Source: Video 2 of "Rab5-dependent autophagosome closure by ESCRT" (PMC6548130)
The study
The authors delete genes for subunits of ESCRT, a membrane-scission machinery known from the endocytic pathway, and for the related ATPase Vps4 in yeast, starve the cells of nitrogen to induce autophagy, and test whether and at which step autophagy is affected.

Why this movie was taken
It follows the autophagosome marker GFP-Atg8 (green) over time in living vps4Δ mutant cells, which lack Vps4; Video 1 is the wild-type counterpart. Cells were grown in rich medium to log phase, shifted to nitrogen-starvation medium (SD-N) for 15 min, then spotted on SD-N with 2% agar. Spinning-disk confocal, three z-planes 0.6 µm apart, one time point every 6 s, played at 10 frames per second. Single panel, green channel only; cell outlines and vacuole are not marked. The printed clock runs from about 4 min 21 s to 37 min 6 s; its zero point is not stated. No scale bar is given.

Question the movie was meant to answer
How does the GFP-Atg8 signal in starved vps4Δ cells behave over time, in number, position, movement and persistence?

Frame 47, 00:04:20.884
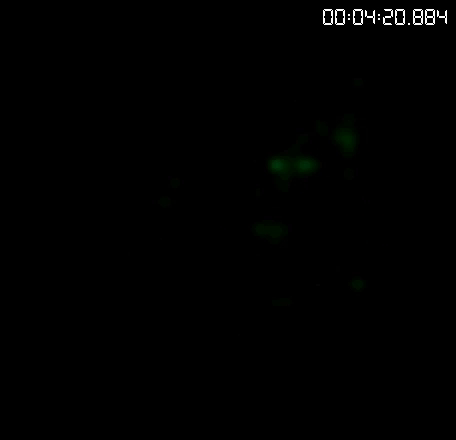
This is a budding yeast cell that has just lost its nitrogen supply, a shift known to lower TORC1 activity and switch on autophagy. Atg proteins then gather beside the vacuole at the pre-autophagosomal structure, where Atg8 is attached to phosphatidylethanolamine in a growing cup, the phagophore. The cup seals into a double-membraned autophagosome, whose outer membrane fuses with the vacuole. The inner vesicle and its Atg8 are broken down there, while the GFP tag survives longer and lights the vacuole lumen. In wild type, a GFP-Atg8 dot therefore normally lasts only minutes. Vps4 is the ATPase that remodels and recycles ESCRT-III, so deleting it tests whether autophagy needs this scission machinery, for example to seal the phagophore, or needs it at another step.

The mutant cell builds up Atg8 bodies over these first minutes, so early recruitment does not require Vps4. One weak body sits near the cell's edge for the first 50 s, then nothing stands clearly above the speckled cell background until about 1:56. Flickers follow, and by 3:05 one body is intense for several frames before it loosens. By 4:15 two neighbouring bodies and weaker ones are present; at 4:21 all are dim, the pair clearest. The faint background fills one rounded area and every body lies inside it, so this is probably a single cell with several Atg8 structures. GFP-Atg8 alone cannot tell open phagophores from sealed autophagosomes, and weak lumenal GFP could be lost in so dim a recording.

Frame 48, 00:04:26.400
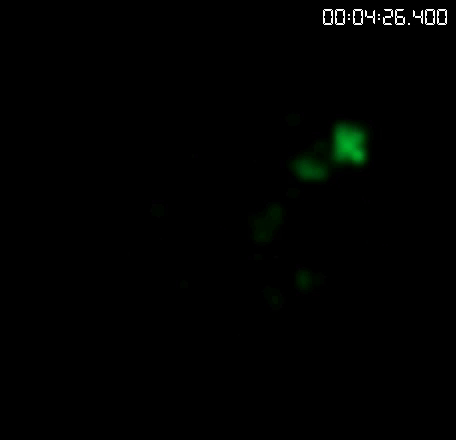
The Atg8-bearing bodies are rearranging within about 6 s, far faster than a phagophore forms, which takes minutes. The strong body set apart from the central pair is now much brighter, larger and lobed, with a distinct bright knob. Several Atg8 structures have probably crowded together there or moved into the imaged planes; new Atg8 lipidation could hardly add so much signal so quickly. The frame before was a momentary dip, and 6 s before that the pair's site was the brighter one, so the two sites have also swapped prominence.

Of the neighbouring pair, one body remains, broadened, and its partner is no longer separate: it may have drifted out of focus, joined its neighbour or moved into the bright group. The weaker double body persists but its two parts have changed orientation. The isolated lower dot has gone from its place while another appears some distance away; both are close to background in strength, so they may not be one structure. This mobility hints that some bodies are not held at a fixed assembly site, but sealing and delivery to the vacuole remain unresolved.

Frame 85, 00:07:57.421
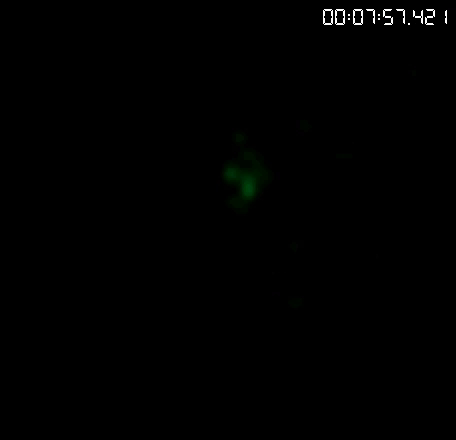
The mutant's Atg8 structures gather into, or come into focus as, one dominant mass that stays intense for about 2 min 45 s, then drops within one frame interval. Until about 5:00 there were still separate, elongated bodies. From 5:05 there is a compact, saturated mass, at first with weak companions, and it persists through 7:51 while shifting position and changing outline. Growth of a single phagophore is unlikely to explain so abrupt a gain; clustering of several bodies, or their entry into the imaged planes, is more plausible.

At 7:45 the mass dims to a smaller lobed body and 6 s later is bright again, so such dimming can reverse. By 7:57 only a dim group of several spots remains close to where the mass was. This could be a cluster loosening or moving mostly out of focus, which would fit unfinished autophagosomes held together. Fusion with the vacuole would also remove a dot, and weak lumenal GFP could be missed. Whether the mass returns nearby should help separate these; this loss alone does not show completed autophagy.

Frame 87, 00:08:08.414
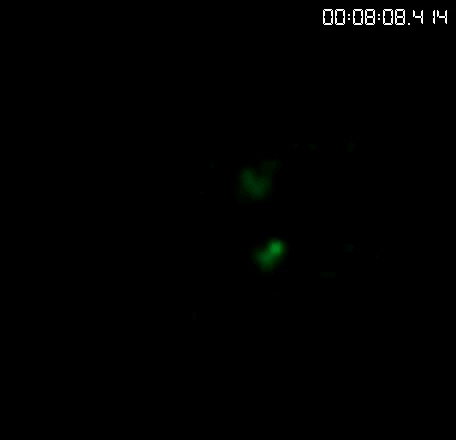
The mutant cell still holds bright Atg8 structures, which weakens the idea that the earlier fading meant delivery to the vacuole. Within about 5 s a strong two-part body, a compact knob joined to a broader, dimmer part, appears apart from the old cluster, where only a faint smudge lay just before. Assembling a phagophore takes minutes, so a structure already loaded with Atg8 most likely moved into the imaged planes. It could be part of the mass that faded, shifted sideways and in depth, or a separate body in the same cell, since it lies inside the one rounded area that the faint cell background fills.

The old cluster dims and blurs further at 8:02, then firms into a weak, bent body in nearly the same place. It has therefore not been consumed, and its remaining members probably stay close together while tumbling or drifting in depth. Neither site leaves a visible lumenal glow, and whether these membranes are open or sealed remains unknown.

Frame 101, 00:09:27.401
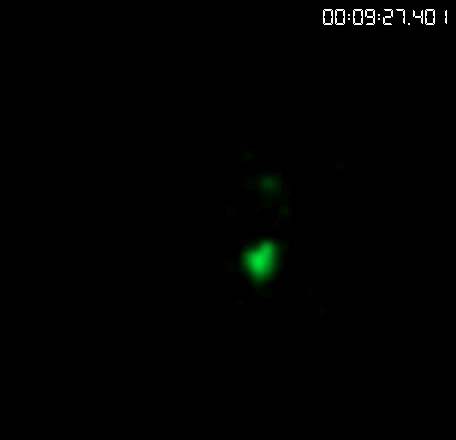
The mutant cells keep at least two Atg8-bearing clusters alive through this interval. The old cluster's return answers the earlier question: within about 10 s it brightens again where it had faded, so that fading was probably loss from the imaged planes rather than delivery to the vacuole. Through 8:47 it shows a bright core with dimmer lobes that change arrangement, as expected of several membranes loosely held together and tumbling.

The second body nearly vanishes by 8:36, reappears in two parts closer to the cluster, then moves away and becomes the brightest structure by 9:27. Both are strong at 8:47, so they are separate structures by then, not one mass shifting sideways. The first cluster has again faded to a small spot, which by the same logic is not evidence of turnover.

Such persistence would fit autophagosomes stalled before closure, but closed ones failing to fuse with the vacuole could look the same.

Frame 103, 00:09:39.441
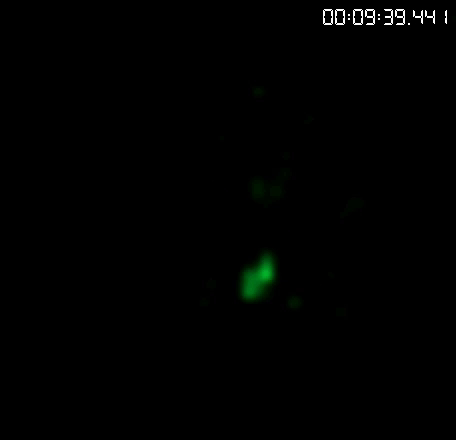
The mutant's brighter Atg8 cluster outlasts an apparent disappearance. At 9:33 it falls to a faint smudge and a small dot, but 6 s later a strong body is back in nearly the same place. Fusion with the vacuole followed by building a new autophagosome could not happen that fast, so the same Atg8-loaded membranes most likely left the imaged planes and returned.

The first cluster's remaining spot also dims at 9:33, so a brief focus shift may have hidden both. My earlier notes may therefore have credited too much of the flicker to the bodies' own tumbling.

The returning structure has two clearer lobes, a narrow bright one beside a broader dimmer one, where a notch was already visible at 9:27. This suggests at least two adjoining autophagic membranes, though one irregular membrane is possible. The first cluster now shows two faint neighbouring spots, so some signal remains there. Neither site shows evidence of delivery, and closure is still unresolved.

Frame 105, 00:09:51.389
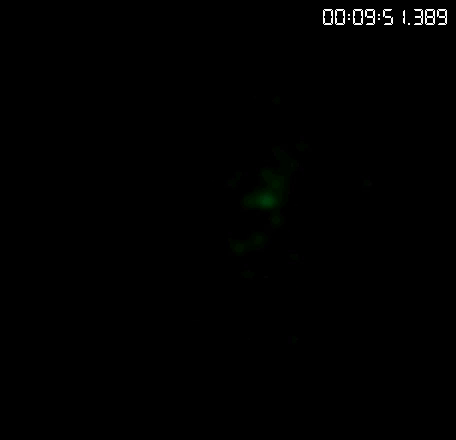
The mutant's two Atg8 clusters both survive, but they swap prominence before dimming together. By 9:45 the first cluster is again a bright, lobed body near where only two faint spots remained, further evidence that its loss was not turnover. The second dims at the same time and bends into a crescent with a knob. Opposite changes suggest the clusters lie at different depths or move independently, so a uniform drop in brightness cannot explain everything.

The crescent could suggest an open phagophore cup, but several adjoining membranes would look similar at this resolution. Six seconds later both sites are dim, and the second more completely so. The first retains a core with weaker lobes, consistent with several Atg8-bearing membranes held together. The faint spots between it and the second cluster's former place are no stronger than the cell's flickering background, so they cannot be counted as members of either cluster. The diffuse signal around the core is too patchy to call vacuolar GFP.

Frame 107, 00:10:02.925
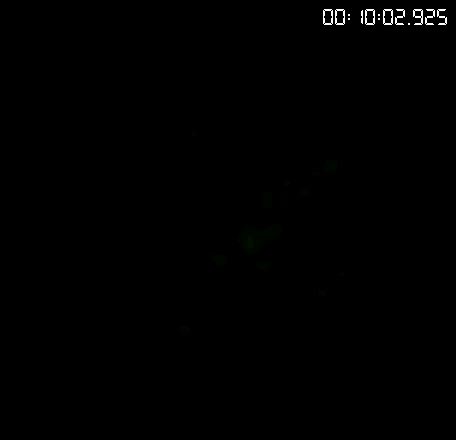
The mutant's Atg8 membranes drop out of view one group after the other, more likely by leaving the imaged planes than by being consumed. The second cluster was already lost 12 s earlier, and at 9:57 only a small dot marks its former place, weak enough to be cell background. The first cluster is then still a compact core with an attached lobe, much as it was 6 s before.

By 10:03 the first has gone as well: a diffuse patch between the two former sites is the only trace, and it is no stronger than the background. Vacuolar fusion could remove one autophagosome quickly. The staggered loss means that a single focus change need not explain both, so movement of each group in depth is as likely. In a frame this dim, the absence of visible vacuolar GFP says little, so recovery of the clusters would be the better test.

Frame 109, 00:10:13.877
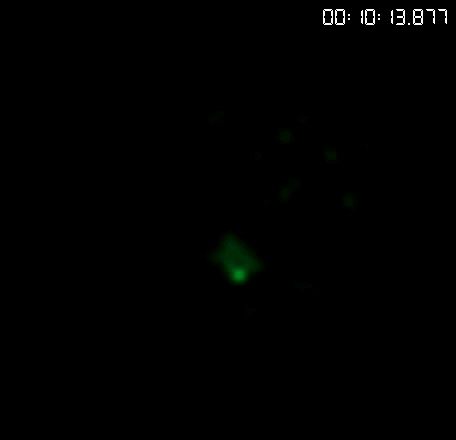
The mutant's Atg8-bearing membranes return, so the loss at 10:03 was very probably a focus or depth change and not vacuolar delivery. By 10:08 a weak, bent body with three lobes is visible, and less than 6 s later a strong compact knob joined to a broad, dimmer, angular body occupies nearly the same place. Lipidating that much new Atg8 would take longer, so preformed membranes have most likely moved into the imaged planes.

The group lies close to where the second cluster was at 9:45 and well away from the first, so it is most likely the second returning; the first is still out of view. The three lobes are too faint to count as separate membranes. The broad part could be out-of-focus members; its angular shape and sudden appearance argue against vacuolar GFP. Vps4 loss is known to create swollen class E endosomes, which Atg8 structures might contact, but no endosomal marker tests that here. Closure remains unresolved.

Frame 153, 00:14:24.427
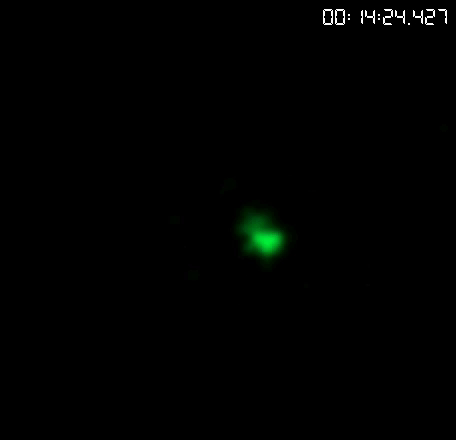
The mutant's Atg8-bearing membranes form one dominant cluster that is present in every frame for four minutes, although it shifts and changes shape. From about 10:36 to 12:45 it is large, mostly intense and lobed, most simply several bodies gathered together or lying within the imaged planes. Saturation hides their boundaries. By 12:58 it is dimmer and bent, then compact at 13:44. Those rearrangements again suggest loosely held members in a mobile group.

A second body shows beside it at 10:42, near the first cluster's former place, then is lost for over three minutes. At 14:07 a distinct second body is visible again; the gap closes and by 14:19 the two touch, which explains the bright part adjoining a weaker, broader one now. So the two groups had not joined earlier; one had probably been out of focus, and their present contact does not show that membranes fused. The dimming after 12:47 could reflect depth, bleaching or delivery of some members. Cluster signal has now lasted about ten minutes, but wild-type dots can approach that, so persistence alone does not yet show stalling.

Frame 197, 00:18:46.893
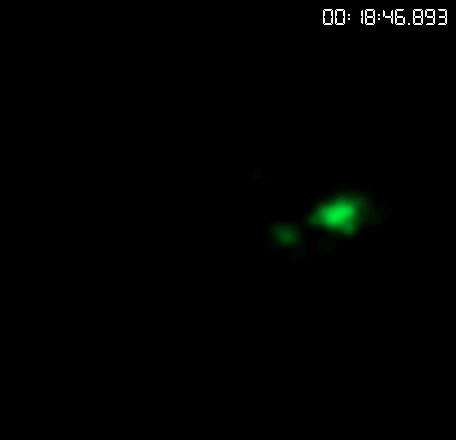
The mutant again shows two separate Atg8-bearing clusters, so the second had more likely gone out of focus around 11-14 min than joined the first. They separate by 14:36, the returning one brightens, and from 15:52 to 17:49 it is compact and intensely bright apart from a brief dip near 17:00. Meanwhile its partner changes from an elongated body to a crescent, then to small spots around a dim centre. That ring could be several membranes packed together or Atg8 around one larger compartment; the crescent alone does not establish an open phagophore.

Between 16:53 and 17:18 the bright cluster swings through roughly 80 degrees around its weaker partner, which barely moves, at similar spacing. This is a mobile pair in what is probably one cell, though the cell itself could have turned. Around 18:00 the larger cluster dims into several connected spots next to its partner. By 18:11 it is bright again, arguing against wholesale delivery, and it stays intense to 18:41 while one or two faint bodies lie beside it. Cluster signal now spans over 14 min, making persistence more convincing, although members could be replaced.

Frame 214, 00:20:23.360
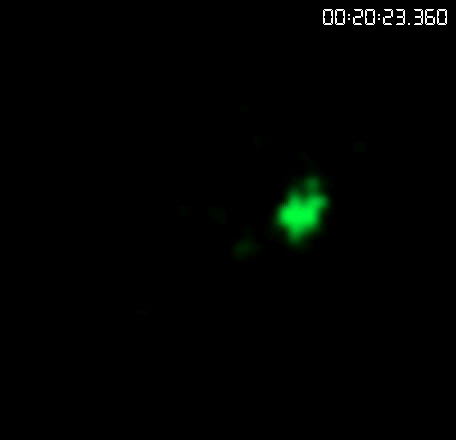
The mutant's dominant Atg8 cluster survives two more near-disappearances, so its members are still being retained and not delivered wholesale to the vacuole. It is broad and intense at 19:04, falls to a dim lobed body at 19:21, and is saturated again 6 s later close by. It drops further at 19:56 and is strong by 20:07. Recoveries that fast cannot be rebuilding and fit movement in depth or a focus change. By 20:23 several lobes and a weaker outlying knob project from a saturated core, and the group has drifted toward its former partner's place. Repeated rearrangement favours several autophagic membranes held together over Atg8 coating one large compartment, though outline alone is weak evidence and a single irregular membrane is not excluded.

The weaker partner is not distinct at 19:04, but one or two faint bodies recur on its side of the cluster, clearly so from 20:07 to 20:23. They return in nearly the same places from frame to frame, unlike the flickering cell background, so a weak partner probably remains. Cluster signal now spans about 16 min, consistent with a block before or after closure, though replacement of individual members remains possible.

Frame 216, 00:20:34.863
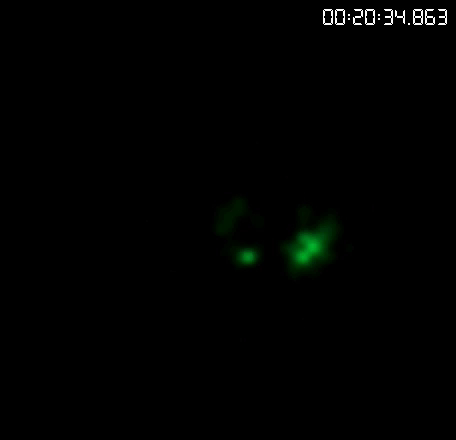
The mutant's main Atg8 cluster again survives a near-loss, and it comes back in a form that shows its parts. At 20:29 it drops to faint, scattered spots, one close to where the outlying knob had been. Less than 6 s later two bright, touching bodies with dimmer extensions appear, displaced from the saturated core. Preformed membranes moving in depth or separating laterally explain this better than vacuolar delivery and reassembly. The clear pair strengthens the case for several autophagic membranes held together, although the group is dimmer than at 20:23 and some members may still be out of focus.

A separate faint dot stays nearly in place throughout and then brightens, so the cluster's displacement is not simply drift of the whole field. It could be the missing partner returning, but its identity is uncertain. A weak, elongated body lies beside it. The faint bridge at 20:29 is too dim to call a membrane connection, and closure remains unresolved.

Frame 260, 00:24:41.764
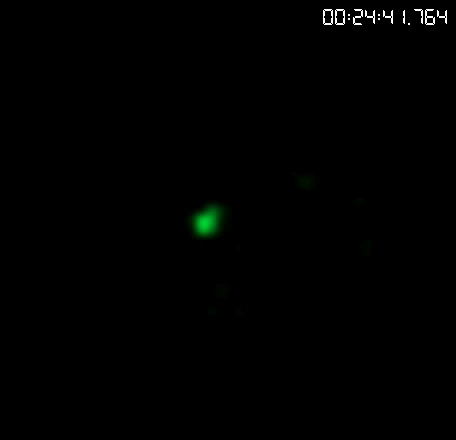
The mutant's main Atg8 cluster regains its intensity, splits and rejoins, and by 23:07 is one of three separate groups, two of which have left view by 24:42. From 21:02 one saturated mass stands close to the former bright pair, and the separate dot is no longer distinct. At 21:49 the mass is two adjoining bodies, a saturated one near the dot's place and a weaker one where the pair had been; 6 s later they are merged again, and at 21:59 the mass is bent with a protruding lobe. That fits adjoining groups that touch and part.

After a dim spell near 22:15 the main cluster is bright again, with the weaker body on one side. A third body appears on its opposite flank at 23:01 to 23:07, comes close to it, and is the brightest of all at 24:08 to 24:14, then drops out within 6 s. So sudden an arrival and loss fits preformed membranes moving in depth. The main cluster fades over the last minute and a half. The compact body at 24:42 lies where the first weaker body was, so it is more likely that body back in focus than the main cluster relocated.

Bleaching or delivery of some members could contribute to the fade, but earlier disappearances reversed, and reappearance would favour retention. Atg8 structures have persisted in view for about 20 min, though this does not follow individual membranes or show whether they are sealed.

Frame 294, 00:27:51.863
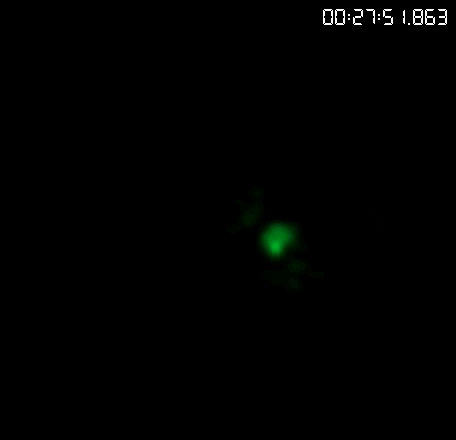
The mutant retains at least three separate Atg8-bearing groups, so 24:42 caught two largely out of view rather than one survivor. Six seconds later the former main cluster is visible again where it had faded, so that slower fade was also reversible, and another group appears near the opposite side of the cell. By 25:15 a bent body, a crescent and a weaker group, probably the former main cluster judged by its steady position, coexist. All dim by 25:33 to 25:45, but two return strongly by 26:18 and all three are visible at 26:50. This favours retention of Atg8-loaded membranes.

One group goes from crescent to T-shape to a broken ring. A crescent alone could suggest an open phagophore, but the T-shape fits several adjoining membranes better. Between 26:18 and 26:50 the groups shift roughly the same way, so movement of the cell or the field may explain some of the mobility attributed to the bodies.

The ring-like group then fades to faint spots by 27:18, and only weakly recovers, while a knob and broader body persist to 27:52. Delivery of some members remains possible. Persistence fits a late block in autophagy; closure remains unresolved.

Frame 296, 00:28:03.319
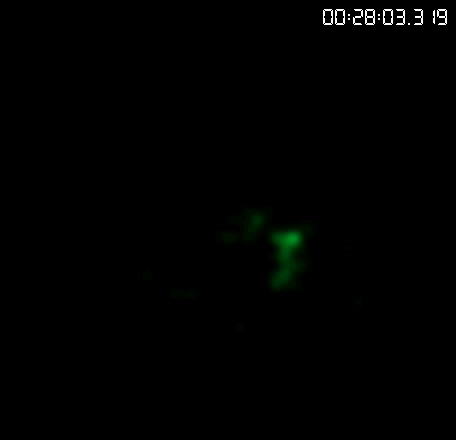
The mutant's Atg8-bearing membranes survive another brief loss and come back spread out as a bent chain instead of one compact body. The knob and broader body fall to a small dot with a faint tail at 27:57, while the weak group beside them blurs to a haze. Six seconds later a bright bar leads through a narrow stalk into a dimmer lower arm, and that neighbouring group sharpens too. Because both sites dim and recover together, a focus change probably explains much of this; vacuolar delivery followed by rebuilding would take minutes.

The chain probably holds several adjoining autophagic membranes, seen side-on after turning. Its lower arm reaches where faint spots lay at 27:51, so it may include a second group overlapping the first. One elongated, unclosed phagophore is possible, but the uneven brightness favours separate members. The haze at 27:57 is too faint and short-lived to call vacuolar GFP. Persistence is supported again; whether the membranes are sealed is not.

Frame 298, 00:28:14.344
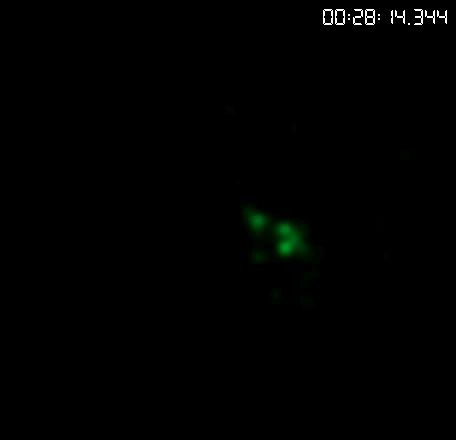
The mutant's Atg8-bearing membranes come through one more brief loss, and the chain proves not to be a fixed unit. At 28:08 every group dims together, most simply through a focus change, and the chain breaks into a small central body and faint patches where its lower arm lay. By 28:14 two bright knobs joined by a dimmer arc sit near the former upper bar, while the lower arm has only faint spots near its place. This weakens the idea of one elongated phagophore and supports the lower arm as a separate group, now probably out of focus, though delivery of some members is not excluded.

The neighbouring group is brighter than at 28:03 even as the lower arm stays faint, so the groups probably lie or move at different depths. The arc with knobs could suggest a cup seen side-on, but its shape is new within 6 s and adjoining bodies would look alike. No vacuolar glow is evident, and closure remains unresolved.

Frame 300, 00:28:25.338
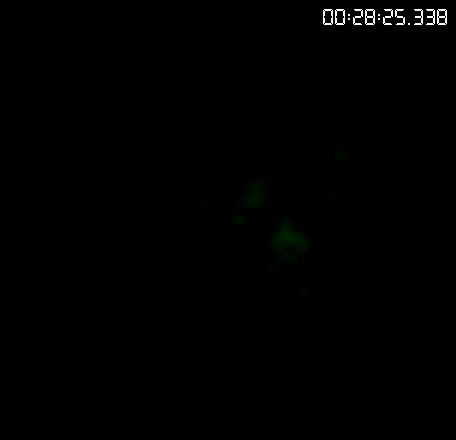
The mutant's main Atg8 group stays in place as it fades over 11 s, while its neighbour apparently moves away, so the two are not rigidly linked. At 28:19 the main group still has its lower knob and a dimmer branched part, but beside it the neighbour's single bright body is replaced by two adjoining dots farther off. They may be the neighbour's members, carried or turned into view, or a different pair; a faint dot near the neighbour's old place at 28:25 keeps both options open. Drift of the whole field cannot explain the change, because the main group did not follow.

By 28:25 both groups are dim and blurred, most simply through defocus, as in earlier reversible losses. A faint tail below the main group makes it likelier that some lower-arm members remain out of focus and were not delivered. The dark gap within the main group could lie between packed membranes, but is too faint to identify a phagophore opening or vacuole. Closure remains unresolved.

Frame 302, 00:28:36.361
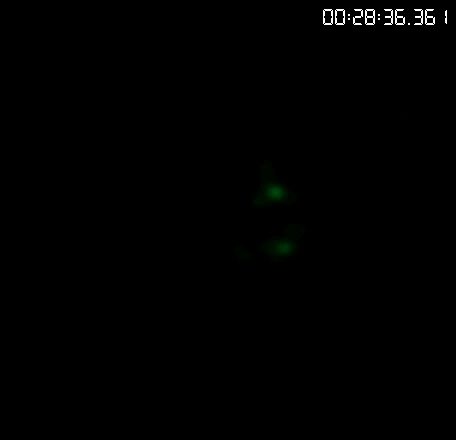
The mutant's Atg8 groups stay faint for one more frame and then begin to sharpen again, so the dimming at 28:25 was probably another reversible loss and not delivery to the vacuole. At 28:31 the main group's broad body appears as three dots of different brightness. Separate membranes turning through focus would look like this, but the dots are no stronger than the flickering background of the cell, so they are weak support for several members and cannot settle what the dark gap at 28:25 was.

The neighbour changes from a lobed body to a bar, then to a brighter core with three dim arms, while the main group becomes a compact body with a faint extension and a detached smudge. The middle dot, lying between the groups, is no longer separate by 28:36; it may have joined either one, left focus or been background. The two groups' cores shift a little in opposite directions, so field drift alone does not explain the motion. Both are still much dimmer than at 28:14, and closure remains unresolved.

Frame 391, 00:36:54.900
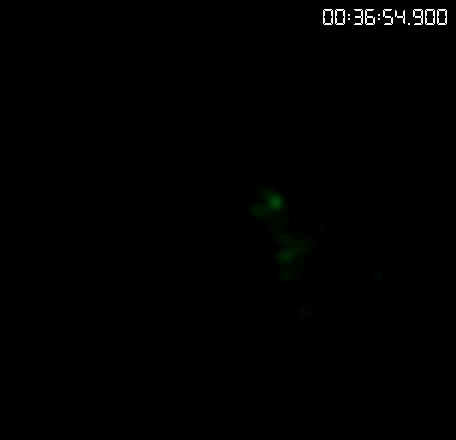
The mutant regains strong Atg8-bearing groups over these eight minutes and keeps them, so autophagy has not visibly cleared them. By 29:48 four separate bodies are visible, the most yet. From about 30:42 to 33:00 one group dominates, often saturated, with a weaker one beside it, and from 33:07 to 36:05 the two mostly touch as an elongated or bent body of two or more lobes. They have come together or overlapped; fusion cannot be inferred.

At 35:02 everything vanishes for a single frame and returns unchanged, an imaging lapse. From 36:10 to 36:44 the bodies fall to background for over half a minute while faint cell signal remains. They are back by 36:55 near the same place, as a knob with dimmer lobes and a weak bent chain, so they had probably left the imaged planes.

Between 4:26 and 36:05 no gap exceeds a few frames, well beyond the minutes a wild-type dot lasts, though individual membranes could have been replaced. The faint outlying dots match background and do not show new assembly. Persistence favours a late block, probably at or after phagophore expansion, but GFP-Atg8 alone cannot separate failed closure from failed fusion.

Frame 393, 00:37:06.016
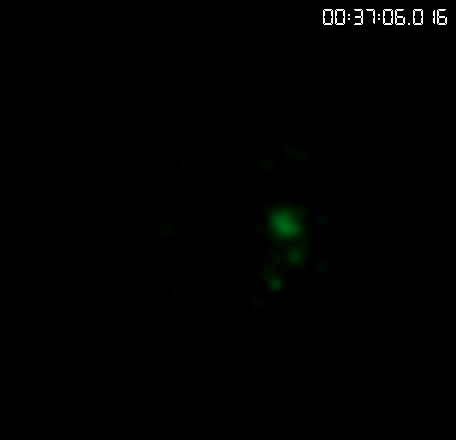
Near the end of the recording the mutant's Atg8-bearing membranes are still regrouping, with no sign of clearance. At 37:00 a broad body appears next to the neighbour's knob, where only the faint bridge lay, so that bridge was more likely out-of-focus members than a membrane link. Six seconds later this place holds the strongest body, large and slightly elongated, and the knob is no longer separate. The knob has probably joined or overlapped it, though it may have left focus; neither shows that membranes fused, and new Atg8 lipidation would be too slow for the gain. The bodies are still recovering from the loss before 36:55, so part of this gain is probably their return to the imaged planes.

The main group's chain scatters into weak spots, then two clear dots, as expected of separate membranes moving through depth.

Over more than half an hour, Atg8 structures form without Vps4, then persist as mobile clusters, often in several separate groups. That fits a late block, probably failed closure given ESCRT's scission role, but a closure assay is needed to exclude failed fusion. The lack of a vacuolar glow adds little in so dim a recording.

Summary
Nitrogen starvation is known to lower TORC1 activity, so Atg proteins gather beside the vacuole and attach Atg8 to a growing phagophore. This normally seals and fuses with the vacuole. In the wild-type companion movie one Atg8 dot lasts about 8 min, from 12:35 to 20:29, then the cell stays almost dark until about 26 min. Without Vps4, which recycles ESCRT-III, the cell still concentrates Atg8 into bodies: one weak body in the first 50 s, flickers from about 2 min, and one intense mass from 5:05 to 7:51. From 8:08 there are at least two groups, which repeatedly fade and return within seconds (9:33 to 9:39, 10:03 to 10:14, 19:21 to 19:27). Recovery that fast probably reflects movement in depth or focus changes, because rebuilding autophagosomes takes minutes. Three groups coexist at 23:07 and 25:15, and four at 29:48. They are lost for over half a minute after 36:10, return, and are bright at the end (37:38). Autophagy therefore starts without Vps4 but probably stalls late, before or after closure.

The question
The movie answers this in large part. Persistence is clear: between 4:26 and 36:05 Atg8 bodies are never lost for more than a few frames, whereas the wild-type dot appears, lasts minutes and disappears. Number rises from one dominant body to three or four separate groups. They change place independently, part, touch and swing around each other, although focus changes and cell movement account for some of this. All lie within one rounded area of faint background, so they probably share one cell. Position relative to the vacuole cannot be judged, and individual membranes were not followed, so replacement remains possible. The wild-type cell shows no distinct vacuole-shaped glow even after its dots vanish, so the lack of one here is not evidence of a block. GFP-Atg8 alone cannot separate failed closure from failed fusion; other work reports that unclosed phagophores accumulate at the vacuolar membrane in ESCRT mutants, with vps4Δ resembling snf7Δ (PMC10607680).

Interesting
First, separate groups rearrange yet stay in the same part of the cell (16:53 to 17:18, 23:07, 29:48). Stalled membranes may be tethered to each other or to a shared site such as the vacuole. I am confident of several groups, less so of several members within each, because the wild-type dot also looks lobed. Imaging all depths with vacuole and Atg9 or Atg17 markers, then correlative electron tomography, would test this.

Second, some groups form a ring or crescent around a dim centre (about 16-17 min, 26-27 min). This could be packed autophagosomes, an open cup, or Atg8 membranes around a swollen class E endosome, known in vps4Δ cells. My confidence is low. An endosomal marker such as FM4-64 or Vps10 would help, and protease protection would test whether membranes are open.

Third, further bodies come into view late (23:07, 24:47, 29:48) while older groups remain, which could mean that initiation continues when earlier structures are not cleared. Confidence is moderate at best, because hidden bodies could have turned into view. Photoconverting tagged Atg8 midway would separate old structures from new ones.

